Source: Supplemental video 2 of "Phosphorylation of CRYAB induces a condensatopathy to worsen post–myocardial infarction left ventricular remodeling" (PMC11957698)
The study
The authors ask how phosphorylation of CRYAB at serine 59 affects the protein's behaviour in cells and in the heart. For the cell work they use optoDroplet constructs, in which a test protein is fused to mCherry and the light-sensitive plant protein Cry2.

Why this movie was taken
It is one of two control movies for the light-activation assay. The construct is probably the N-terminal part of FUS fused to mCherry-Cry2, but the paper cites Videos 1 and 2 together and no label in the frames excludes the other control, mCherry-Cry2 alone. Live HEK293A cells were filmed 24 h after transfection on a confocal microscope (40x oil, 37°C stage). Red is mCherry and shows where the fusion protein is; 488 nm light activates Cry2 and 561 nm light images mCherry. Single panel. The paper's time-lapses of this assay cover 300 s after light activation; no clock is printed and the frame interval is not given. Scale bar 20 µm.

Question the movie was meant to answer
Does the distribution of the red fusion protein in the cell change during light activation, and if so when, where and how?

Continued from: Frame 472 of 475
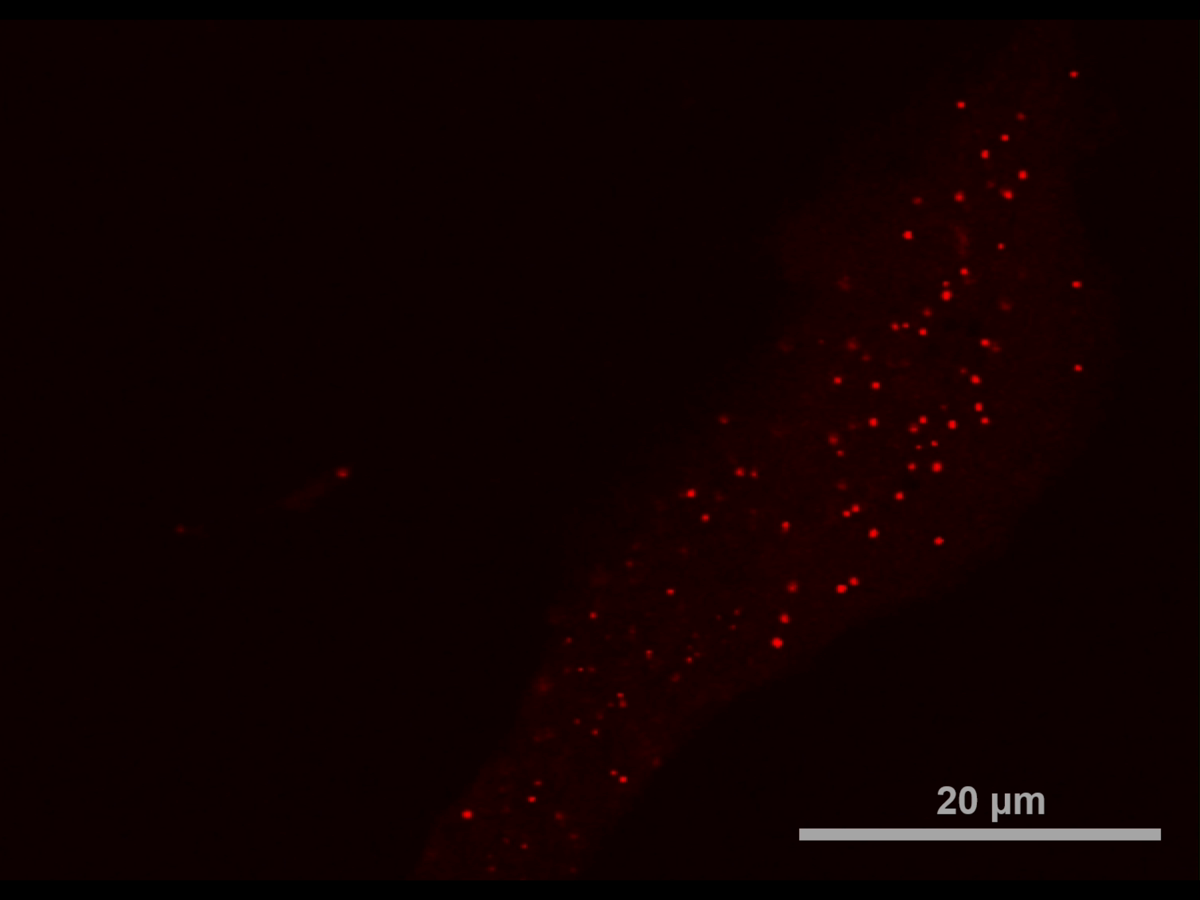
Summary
This HEK293A cell makes a Cry2–mCherry fusion that blue light can drive into oligomers, and mCherry shows where it collects. Times assume the movie spans 300 s, with a new image about every 4 s. The fusion was dispersed at the start and still at about 19 s (frame 30), apart from a diffuse brighter patch in the broad middle. The first faint puncta appeared at about 37–41 s (frames 59–65), and roughly fifty were visible through much of the cell by 57 s (frame 90). The lag and scattered onset fit oligomers crossing an assembly threshold. The haze then fell by about a tenth by 66 s (frame 104), as expected if clusters drew on the dispersed pool. Clusters multiplied and grew nearly in place to about 104 s (frame 164), and kept gaining ever more slowly to about 220 s (frame 349), before levelling off. One likely merger occurred at about 140–165 s, taking roughly 20 s, while several close pairs stayed separate. The last acquired image is probably held from about 290 s, so the ending adds no evidence of stability.

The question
Yes: the fusion changes from dispersed to about a hundred small clusters, with part staying dispersed. Frames 1 and 30 show the dispersed state, 59–90 the onset, 90–164 fast growth, 164–349 slowing growth, and 349–461 near-steady persistence. Clusters form through much of the cell, and distinct ones appear in the neighbouring sliver.

The movie answers "when" and "how" only partly. Light onset and frame interval are unmarked, and there is no dark control, so blue-light dependence is inferred from the assay. No nucleus can be seen, so nuclear and cytoplasmic clusters cannot be separated. The companion control movie stays diffuse throughout, and other work finds mCherry–Cry2 alone diffuse and FUS–mCherry–Cry2 condensing under blue light (PMC13604679). This is therefore very probably the FUS construct, although neither movie is labelled and the cells may differ in expression. Liquidity and reversibility are untested.

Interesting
1. Close pairs persist: several neighbours about 0.6–1 µm apart stay resolved for a minute or more, one pair from the first puncta to the end. Cytoskeletal caging, tethering, a gap in depth or stiff surfaces could explain this. I am confident of the persistence, but not the cause. Actin or microtubule disruption with 3D tracking would test caging; recovery after bleaching would test internal mobility.

2. After about 140 s the clusters gain roughly 40% in summed signal while the haze rises about 10% instead of falling. Protein from outside the optical section, clusters settling into focus, or a drift in display gain could explain this, though uniform gain alone would raise both equally. I am confident of the rise, but not its source. Z-stacks of total mCherry over time would close the balance.

3. Clusters are unevenly distributed: brighter ones crowd the broad middle, many in the lower half are smaller and dimmer, and the upper-left bulge has almost none. Cell thickness, local protein supply or excluded regions could cause this. I am moderately sure of the pattern. Z-stacks with volume and nuclear markers would test it.

4. A faint mCherry streak about 2 µm long persists in the upper part of the cell (frames 164–472), unlike the round puncta. It could be protein on an organelle or filament, trapped between membranes, or clusters blurred below focus. I am fairly sure it persists, but its identity is a guess. Organelle and cytoskeletal markers with z-stacks would distinguish these.

